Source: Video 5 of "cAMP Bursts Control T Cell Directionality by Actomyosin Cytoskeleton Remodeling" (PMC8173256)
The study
The authors film human CEM T cells, a lymphoblastic cell line, crawling on glass coated with the chemokine CXCL12 and the adhesion molecule VCAM-1. They follow intracellular signals and the actomyosin cytoskeleton together with cell shape and path.

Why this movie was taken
It follows the messenger cAMP in a single migrating cell. The cell was transfected with TEpacVV, a FRET biosensor for cAMP; no drug was added. Left panel: transmitted light, in which other cells are also visible. Right panel: the biosensor ratio (Turquoise/FRET) in false colours on black; a higher ratio means more cAMP, with red at the high end of the scale. Cells without the biosensor do not show in this panel. Wide-field microscopy at 37°C, one image set every 10 s; the printed clock (min:s) runs from 00:00 to 15:00. Scale bar (white, right panel) 10 µm.

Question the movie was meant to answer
Does cAMP vary within a T cell as it migrates, and if so, when, where in the cell, and with what relation to its shape and movement?

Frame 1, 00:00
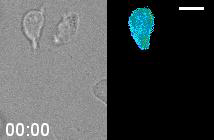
A CEM T cell crawls by pushing out an actin-rich front while myosin II contracts the rear, often drawn into a tail, the uropod. Here immobilised CXCL12 stimulates it through CXCR4, and VCAM-1 gives its integrin VLA-4 (α4β1) a foothold. Adenylyl cyclases make cAMP and phosphodiesterases destroy it. CXCR4 couples mainly to Gi, which restrains cyclases; in other cells, cAMP acting through PKA and Epac tunes RhoA, Rac, Rap1 and integrins, so its place and timing could influence protrusion and retraction. In TEpacVV, cAMP binding to the Epac domain separates the fluorophores, lowers FRET and raises the ratio. The experiment asks whether cAMP changes locally as the cell moves.

At the start the sensor-bearing cell is already polarised, about 17 µm long and pear-shaped, with a broad body and a narrow process that resembles a uropod. One frame cannot show which end leads. Its cAMP is low to moderate throughout, with no high-ratio zone; the ratio is slightly higher in the narrow end and along one flank. That could be a shallow cAMP difference, but speckle and thin edges make wide-field ratios uncertain. The sensor-negative neighbour is also elongated, so this shape is not unique to the transfected cell.

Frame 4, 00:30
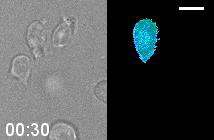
The CEM cell is crawling toward its narrow end: front and rear both advance about 5 µm in 30 s, roughly 10 µm/min, while the cell at the field's edge stays put, so this is real movement. This corrects the suggestion that the narrow process is a uropod; over this interval it leads. It broadens from a slender process into an irregular, ruffled front, which probably reflects Rac-driven actin polymerisation gripping VCAM-1 through VLA-4. A small knob on the trailing broad end is a better uropod candidate. The body keeps pace, so rear adhesions must be releasing, probably with help from myosin II.

cAMP shows no clear change. The faint elevation in the narrow end fades and the trailing end now reads slightly higher, but both are near speckle level. Fast crawling therefore proceeds here without a detectable cAMP rise.

Other cells are settling onto the glass, and one looks tapered within about 20 s of arriving, though it may have been polarised already.

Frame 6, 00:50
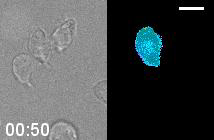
The CEM cell is starting to turn. Its rear keeps retracting at a steady 9 µm/min or so, while the leading tip shifts about 5 µm sideways, mostly in the last 10 s, and gains only 1 to 2 µm along the old path. The cell shortens slightly and its pointed front becomes oblique, with a thin process at the leading corner. One side of the front has probably taken over actin assembly while the other stalls, with myosin II still drawing in the rear. With immobilised CXCL12 all around, the turn needs no external gradient and may reflect chance competition between protrusions.

cAMP stays low to moderate, and the turn comes without a detectable rise. A faint patch near the front fades before the tip finishes swinging. The rear keeps its slight elevation, which could be a shallow gradient or an effect of thinner cytoplasm. The knob at the rear is no longer distinct, so it was probably a transient bulge and not a stable uropod.

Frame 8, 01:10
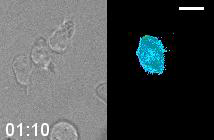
The front of the CEM cell is pushing forward again after the sideways swing of its tip. Front and rear each advance about 3 to 4 µm in 20 s, near 10 µm/min, so the turn reorganised the leading edge without stopping the cell. The rear gains slightly more ground in the first 10 s and the front then keeps pace, leaving the cell about as long as before but a little broader, with a blunter front. Actin assembly has probably spread along more of the leading edge, while rear adhesions still release under myosin II tension.

cAMP remains low to moderate. A small patch at the rear margin is slightly higher in all three images and travels with the cell, which makes a weak rear bias more plausible than random speckle, though thin cytoplasm could still produce it. Its sharper spot at 01:00 fades within 10 s.

The granular sensor-negative neighbour crawls up and by 01:10 its front lies against the sensor cell's flank. The sensor cell neither slows nor raises cAMP at this touch. Another neighbour lengthens a thin process by about 4 µm, mostly within 10 s, while its body barely moves, so this looks like extension and not a tail left behind.

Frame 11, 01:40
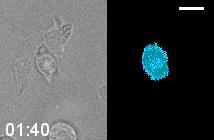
The sensor-bearing CEM cell is slowing. Its front gains about 1 µm in the first 10 s and progressively less after, while its rear advances at first, then also slows, for a total of about 4 µm in 30 s, and the body shortens from about 16.5 to 15 µm. Protrusion thus falters before retraction, as if actin assembly or grip at the front weakened while myosin II kept pulling in the rear. The front has a pointed tip, and a narrow lobe persists at the rear, so dismissing the earlier rear knob as merely transient may have been premature; this could be a uropod.

cAMP stays low to moderate, and the slowing brings no detectable rise. The rear elevation fades and a faint patch near one front corner is equally brief, which weakens the case for a stable rear bias.

The granular neighbour's front stays against the sensor cell's flank until about 01:30; by 01:40 that edge has thinned, and the neighbour spreads spiky processes on its far side. Slowing begins during this contact, so the neighbour might hinder the sensor cell, but the touch began earlier without slowing it and the movie cannot yet establish the link.

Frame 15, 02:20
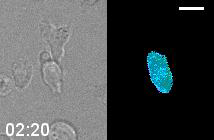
The CEM cell has restarted: its front resumes within 10 s and gains about 5 µm in 40 s, roughly 8 µm/min, while the rear gains about 3 µm and pauses near 02:00. Protrusion outpaces retraction, so the cell lengthens from about 15 to 18 µm and narrows. Actin assembly has probably recovered before rear adhesions fully release. The rear lobe rounds into a knob joined to the body by a constriction. It follows the advancing cell and contains sensor, strengthening the uropod interpretation; myosin II contraction at the neck is a plausible cause.

cAMP stays low to moderate through the restart. The front reads faintly higher in the last three images, so the earlier front patch may not have been merely brief, but the rear and one flank also flicker upward, and thin cytoplasm could explain it.

The sensor-negative neighbour now tapers toward the sensor cell's rear. The restart despite this closeness weakens the idea that contact stopped it.

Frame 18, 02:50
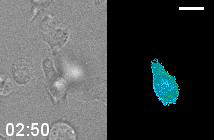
The CEM cell is still stretching: its front advances about 5 µm in 30 s, with roughly half in the first 10 s and progressively less after, while the rear follows at a steadier 6 to 7 µm/min. It lengthens from about 18 to 20 µm. The front changes from a single point to a broader, forked edge, so actin assembly has probably spread along the leading edge, at some cost in forward speed.

The rear knob loses its sharp neck and draws out into a tapered tail, consistent with a uropod stretched by rear adhesions that release more slowly than the front extends.

cAMP remains low to moderate, but the tail and one flank near the front now read slightly higher. The flank's streak at 02:40 weakens within 10 s; the tail's rise, seen in the last two images, may reflect its thinning.

The sensor-negative neighbour withdraws its tapered end and extends its opposite sheet, so the taper is probably its own rear. The two cells are separating.

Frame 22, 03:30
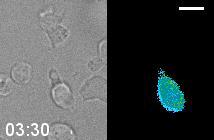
The CEM cell has moved from stretching into uneven retraction. Its front gains almost nothing in the first 10 s, pushes about 3 µm diagonally in the next 10 s as the fork resolves into one leading corner, then slows and blunts. The winning corner has probably concentrated actin assembly before that tip collapsed. The rear advances about 4 to 5 µm in 40 s, fastest alongside the front's push, and the cell shortens slightly. Its tail regains a knob and tight neck, a recurring uropod probably shaped by myosin II.

cAMP now shows its most persistent pattern so far: one flank reads modestly higher in four successive images, joined in the last two by the leading corner. This could be a local rise, but the opposite edge reads lower, so channel misalignment could mimic it. The tail has almost dropped out of the ratio, making its earlier rise unreliable.

The sensor-negative neighbour is now about 9 µm behind, mainly because the sensor cell moved away.

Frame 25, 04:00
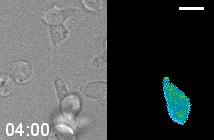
The CEM cell has resumed protrusion and is stretching again. Its front barely moves in the first 10 s, with a thin spike at the old leading corner. By 03:50 that spike has gone and a pointed front has grown beside it, gaining about 4 µm in the last 20 s. Actin assembly has probably shifted to this new site. The rear follows steadily at about 6 to 7 µm/min, so the cell lengthens from about 18 to 20 µm. Its knobbed uropod widens into a tapered and then finger-like tail as the rounded body, probably containing the nucleus, moves ahead. Such reversible narrowing fits fluctuating myosin II tension and lagging rear adhesions.

cAMP stays low to moderate. The flank elevation weakens at 03:40 and returns patchily, weakening the case for a persistent local rise. The tail tip reads slightly higher in three images, but is thin. A small patch behind the front appears only at 04:00.

An out-of-focus object, probably another cell settling, now overlies the front, so contact or optical interference there cannot be excluded.

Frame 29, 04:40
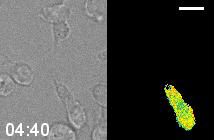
The CEM cell now shows its first clear cAMP rise, which fits activated adenylyl cyclase, reduced phosphodiesterase activity, or both. The small patch behind the front at 04:00 persists and broadens by 04:20, so it may have been the onset. The tail and outer body rise too, and by 04:40 most of the cell reads high, with the steepest change in the last 10 s. The centre lags, leaving a lower zone between front and rear. This builds over several images and far exceeds earlier flicker, although weaker sensor signal or a focus shift could exaggerate it.

The rise begins while the cell is stretched to about 20 µm and still moving. Front and rear each advance about 3 µm; the front makes its last micrometre between 04:20 and 04:30, with cAMP already well up, and only then stops. The body narrows, and a thin strand trails behind the rear, probably still adherent membrane. cAMP, perhaps through PKA, might therefore restrain movement, but the front had already slowed between 04:00 and 04:10 as the rise began. The settling object clears the front, which by 04:20 runs up against a large stationary rounded neighbour, so contact or plain obstruction could also stop the cell.

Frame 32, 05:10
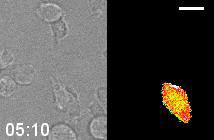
The CEM cell has stopped crawling and is losing its elongated shape while cAMP keeps climbing, which suggests that polarity is being reorganised. The waist first thins until its sensor signal nearly drops out at 04:50. The lower zone reported there may therefore reflect weak signal, not low cAMP. By 05:00 the waist has filled and the sensor-bearing area is about 40% larger, while the rounded, refractile front body fades in transmitted light: the cell probably flattens as cytoplasm and the nucleus redistribute, though a slight focus change may contribute. The front then withdraws about 3 µm, mostly in the last 10 s, while the rear creeps back about 1 µm and widens, so the cell shortens to about 18 µm.

cAMP rises first in both ends and then in the centre, and is high almost everywhere by 05:10. Its spread into the centre makes a real rise more convincing, but the extreme rear rim could come from edge movement or misalignment between channels. Because the rise precedes front withdrawal, cAMP acting through PKA could weaken protrusion or adhesion, though timing alone cannot prove this. Neighbours remain near the front, so contact is still a possible trigger.

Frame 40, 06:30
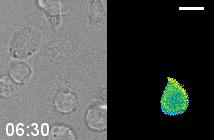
The CEM cell's cAMP rise now proves transient: phosphodiesterases must be clearing cAMP faster than cyclases make it. PKA may drive this, since in other cells it activates long PDE4 forms (PMC4346272). The ratio stays high until about 05:40, dips at 05:50 and falls fastest from about 06:00. The centre falls first while the rim, front lobe and tail lag. At 06:30 the decline is well advanced but unfinished: most of the cell still reads above its level before the pulse.

Over the same interval the cell loses its polarity. Its body broadens while the front lobe shrinks slowly, then the lobe disappears between 06:00 and 06:20, leaving a teardrop about 15 µm long with a rounded former front. The rear tip stays anchored and draws into a point, so some rear adhesion probably persists. cAMP starts dropping before the last front lobe retracts, and no new protrusion has followed. With cAMP still raised, this does not yet show whether the cell can stay stopped without it.

The remaining flank-to-flank difference matches the earlier bias suspected of being channel misalignment. Rounding also thickens the cell, which could exaggerate the fall.

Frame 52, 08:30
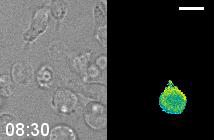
The CEM cell stays arrested while its cAMP completes its fall and then partly recovers. By 07:00 the ratio is back at its level before the pulse and it stays there to about 07:20, so high cAMP is not needed moment by moment to keep the cell stopped. From about 07:30 the ratio creeps up, clearly after 08:10, and by 08:30 most of the cell is moderately raised, the rear half most. Cyclases are therefore probably outpacing phosphodiesterases again.

The cell also pushes out a lobe about 3 µm sideways beside the old front by 07:50; it is a small remnant at 08:10 and gone by 08:20, leaving a compact body. It resembles a failed front or a bleb without lasting adhesion. cAMP is near its lowest when the lobe appears and only slightly higher when it withdraws, so this single episode says little about restraint. The sensor outline is fuzzy and too wide around the low point and shrinks on all sides at 08:00, so background or focus exaggerates the shape change. The rear point shortens to a thin, knobbed remnant.

A drifting cell touches the rear tip from about 07:10 to 07:30, and a neighbour's thin process reaches one flank by 08:20, so contact is a possible trigger for the recovery. Another sensor-negative neighbour elongates and crawls about 8 to 9 µm, so the surface still supports migration.

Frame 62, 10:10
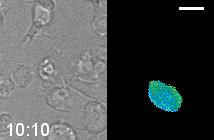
The CEM cell's partial cAMP recovery proves to be a second, smaller pulse, with phosphodiesterases again overtaking cyclases. The ratio peaks at about 08:50, well below the first peak, and falls from 09:00; the body drops first while the rear and one flank lag. It is mostly down by 09:30 and low by 09:50.

As cAMP falls, the cell gives up its old rear. The knobbed remnant broadens into a cone by 09:20, shrinks to a small tip by 09:40 and is gone at 09:50, so its last adhesion has probably let go. Within the next 20 s the rounded body lengthens from about 13 to 16 µm along a new oblique axis, mainly by extending a blunt end beside the former rear. This looks like repolarisation, though directed travel is not yet clear. Low cAMP again precedes extension, which modestly strengthens the inverse relation, but adhesion release could instead set the timing.

A sensor-negative neighbour's long thin process stays against one flank throughout, and the new front grows away from it. That contact might bias the new axis, though one case cannot show it. The flank bias keeps facing the same way despite the new axis, favouring channel misalignment over a cellular gradient.

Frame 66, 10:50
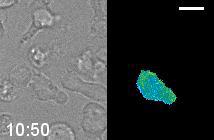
The CEM cell is crawling again, which settles the question left open at 10:10: it has repolarised. Its front advances about 5 µm in 40 s, slightly slower in the first 10 s and then near 10 µm/min, so actin assembly and adhesion have probably become productive at that end. The opposite end follows more slowly, by about 3 µm, and in the last 10 s narrows abruptly behind the broad body into a knob with a neck. A new uropod is probably forming, shaped by myosin II contraction while rear adhesions hold, and the cell lengthens to about 18 µm.

cAMP stays low to moderate, so movement returns with no sustained rise, in line with the inverse relation. Both ends read slightly higher than the centre, and a patch near the leading edge strengthens at 10:40. The new front lies on the side that has read high since the cell was arrested, so this patch could be the same fixed bias, or thin cytoplasm, and not a signal of the front.

A small granular neighbour stays beside the advancing front, travelling about 6 µm with it, and another cell's thin process lies along the rear flank. Proximity alone therefore does not arrest the cell, which weakens contact as a sufficient trigger for the earlier stop.

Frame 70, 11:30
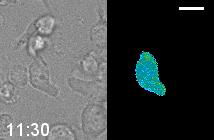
The CEM cell is now migrating steadily and turning. Its front advances 7 to 8 µm in 40 s, about 11 µm/min, with no stall, and its rear follows at about 8 µm/min, so protrusion and rear release are well coupled and length changes little. The blunt front tapers and swings away from the old axis, while the uropod still trails along it, bending the body into a comma. Actin assembly has probably concentrated on one side of the front, with the tail reorienting late as its adhesions yield.

cAMP stays low to moderate, extending the association between movement and lack of a global rise. A modest elevation behind the leading edge recurs in every image, strengthens at 11:10, then shrinks; the tail's elevation also fades. The frontal patch reaches inward from the rim, so it is more than an edge line. But this pole of the cell also read higher while the cell was arrested and had no front there, and during the first run, when the front faced the other way, no such frontal elevation appeared. A fixed optical bias or thin cytoplasm therefore remains at least as likely as a local cAMP signal.

The small neighbour ahead moves about 5 µm, less than the front, which now reaches or overlaps it without slowing, further weakening contact as a sufficient stop signal.

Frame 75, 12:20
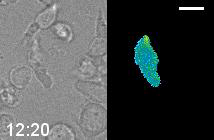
The CEM cell briefly stalls, then surges forward, with no global cAMP rise in either phase; stalling therefore need not involve the cell-wide pulse seen earlier. Its front gains about 2 µm by 11:40, stops, then blunts and recedes about 1 µm by 12:00. A narrower front then advances about 1.5 µm by 12:10 and 4 µm in the final 10 s. Actin assembly has probably focused at one site after spreading or losing grip. The uropod follows steadily at about 5 µm/min, so the cell shortens, then stretches to nearly 21 µm. A stretch of this size was followed by the cAMP rise at 04:00, but not here yet.

A modestly higher ratio persists at the front: it sharpens at the tip at 11:40, spreads along the blunted edge at 12:00 and concentrates in the new tip by 12:20. It follows the front's changing shape, as a local signal would, but a fixed bias toward this side of the cell would also do so as long as the front faces that way, and thin cytoplasm remains a rival. Local frontal cAMP is therefore unproven.

The small neighbour overlaps the stalled front and clears it before the surge, so my inference that contact did not slow the cell was premature; it may have obstructed protrusion locally.

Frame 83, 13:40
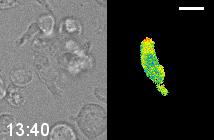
The CEM cell undergoes another strong cAMP rise as it stops and pulls back its front, so a rise coinciding with lost forward movement has now recurred. After a pause, the front gains about 3 to 4 µm, ending in a small bud at 13:00, then stalls with the cell stretched to about 24 µm, its longest so far. The leading rim and rear flank begin to brighten in the sensor ratio at 13:10; by 13:30 the rise has spread through much of the cell and the front has withdrawn, by about 4 µm in total at 13:40. As at 04:00, the rise begins in a stretched cell and before the main withdrawal. The front now reads highest and the centre lags, suggesting stronger cyclase activity or weaker phosphodiesterase activity there, though thin cytoplasm and the fixed bias toward this side may exaggerate the gradient.

The rear, after creeping forward, extends about 5 to 6 µm backward into a necked knob. Because it moves outward, this may be an attempted new protrusion rather than a stretched uropod.

The front tip lies against a sensor-negative neighbour from about 13:00 to 13:20, then separates, reviving contact as a possible trigger. Stalling and onset are too close to order causally, whereas withdrawal clearly follows onset.

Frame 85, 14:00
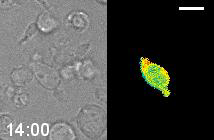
The CEM cell's front is collapsing while cAMP stays raised and spreads inward, so loss of polarity again accompanies a strong pulse. The front withdraws about 3 µm in the first 10 s and 4 to 5 µm in the next. That exceeds its fastest steady crawling, so frontal adhesions have probably let go while cortical tension, likely from myosin II, pulls the lobe in. The cell shortens from about 24 to 19 µm as its body widens into an oval with a high-ratio stub.

The rear knob barely moves and its neck shortens as the body shifts about 2 µm toward it. Without further outward growth, the knob now looks more like an anchor than the new protrusion suggested at 13:40.

cAMP remains highest in the former front, and the lagging centre rises modestly by 14:00. Thickening of the cell makes the central rise harder to dismiss as a thin-edge effect. One flank also reads high where a neighbour lies close, but its opposite rim reads low, so channel misalignment could explain that pattern.

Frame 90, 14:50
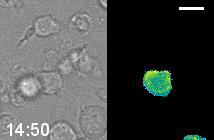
The CEM cell's second strong cAMP pulse is subsiding as the cell rounds up, so phosphodiesterases are again outpacing cyclases. The ratio stays high at 14:10, with a hot spot in the former front, then falls in the centre first while the front stub and one flank lag. The drop is steepest after 14:30. By 14:50, about 100 s after onset, the cell is moderately raised, still above its level while crawling, with the same order of decline as in the first pulse.

The rear knob shrinks to a point within 10 s and is gone by 14:30, so the anchor inferred at 14:00 held only weakly. The front stub persists until 14:40, then merges into a body about 11 to 12 µm across. As before, cAMP falls before the last front remnant disappears. Thickening could exaggerate the fall.

A second sensor-bearing cell, partly in view from 14:10, stays moderate and nearly constant, arguing that the pulse and its decline are specific to this cell. A rounded cell arrives alongside from 14:30 without renewing the rise, so proximity alone is not sufficient.

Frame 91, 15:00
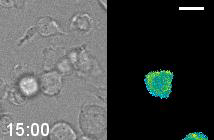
The CEM cell ends the movie rounded and arrested, with cAMP still settling after its second strong pulse, so phosphodiesterase activity probably still exceeds cyclase output. The last raised patches in the upper margin and one flank weaken, leaving most of the cell at a moderate level, not yet as low as during crawling. Its outline stays about 11 to 12 µm across and bulges about 1 µm at one edge, too little to call a new front. After the first pulse, too, movement did not return as soon as cAMP fell, so rebuilding polarity probably takes longer than clearing cAMP.

A sensor-negative neighbour extends a thin process about 3 to 4 µm opposite its tail, so the surface still supports protrusion.

Overall, cAMP varies clearly in time. Both strong pulses begin when the cell is stretched, at about 20 and 24 µm, and peak as it stops, shortens and loses its front, while sustained crawling occurs at low to moderate cAMP. Similar stretches at 02:50 and 12:20 did not bring an immediate pulse, so length alone is not enough, and brief stalls need no pulse. Local frontal elevations remain unproven. Without perturbing cAMP, this movie cannot show whether it causes arrest.

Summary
This CEM T cell crawls when protrusion, probably actin-driven, gains grip on VCAM-1 while myosin II probably pulls the rear free. Adenylyl cyclases and phosphodiesterases set its cAMP. From 00:00 to about 04:00 it migrates at up to 10 µm/min, with brief stalls and a turn, at low to moderate cAMP. cAMP begins rising around 04:00 to 04:20 while the cell is stretched and still moving, becomes high across most of the cell by 04:40 to 05:10 and falls mainly between 06:00 and 06:40. Movement stops at about 04:30, the front withdraws and the cell rounds. cAMP is back at its starting level by 07:00, then makes a smaller pulse that peaks near 08:50 and has mostly gone by 09:30. The last rear tip is lost by 09:50; the cell repolarises by 10:10 and crawls at up to 11 µm/min, again at low to moderate cAMP. A second strong pulse starts at 13:10 in a cell stretched to 24 µm, accompanies front collapse to 14:00 and is still settling in a rounded cell at 15:00. Loss of polarity thus twice accompanies a strong pulse and is reversible at least once.

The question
Partly answered. The movie clearly shows that cAMP varies in time: low to moderate at 02:20, high nearly everywhere at 05:10, low to moderate during crawling at 11:30 and raised again at 13:30 to 14:00. In relation to shape, both strong pulses begin when the cell is long and peak as it shortens. Both accompany arrest, and the rise comes before the main front withdrawal. Short stalls at 01:40 and 12:00 occur without one, so a pulse is not needed for every pause; arrest also outlasts the first pulse by about 3 min. Location is less certain. The ends often rise before the centre, but one side of the cell reads higher whichever way the cell points, and the frontal elevation from 10:50 to 12:20 lies on that side. During the first run, with the front facing the other way, no such elevation appears. Channel misalignment and thin cytoplasm are therefore strong rivals to a local frontal signal. With one cell analysed and no perturbation, causality remains open.

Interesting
First, cAMP seems to follow stretching. In another sensor-bearing cell of the same study, five elongations are each followed within about a minute by a cAMP peak as the cell retracts, much as in the two strong pulses here. Yet similar stretches at 02:50 and 12:20 bring no immediate pulse. I am fairly confident of the order, not of a mechanical cause. Stretching cells in microchannels while imaging cAMP, with a cAMP-insensitive sensor to exclude shape artefacts, would test it.

Second, the cell changes direction after its first pulse. Its new front grows beside the former rear (10:10), and it crawls roughly back the way it came (11:30). A pulse might erase polarity and let a new axis form, although a neighbour's process against the flank might also bias it. The reversal is clear; the link is tentative. Brief light-activated cyclase pulses could test it, with dark and cyclase-dead controls.

Third, cAMP falls before the last front remnants disappear, and crawling returns only minutes after the first pulse, so downstream PKA substrates or lost adhesions may outlast cAMP. The pulses end by themselves within about 2 to 3 min. In other cells PKA activates long PDE4 forms and so shortens cAMP signals (PMC4346272), which makes phosphodiesterase feedback plausible. Neighbours also touch the front around both onsets, although other contacts bring no pulse. Confidence is low for both feedback and contact; phosphodiesterase inhibitors and isolated cells would separate them.

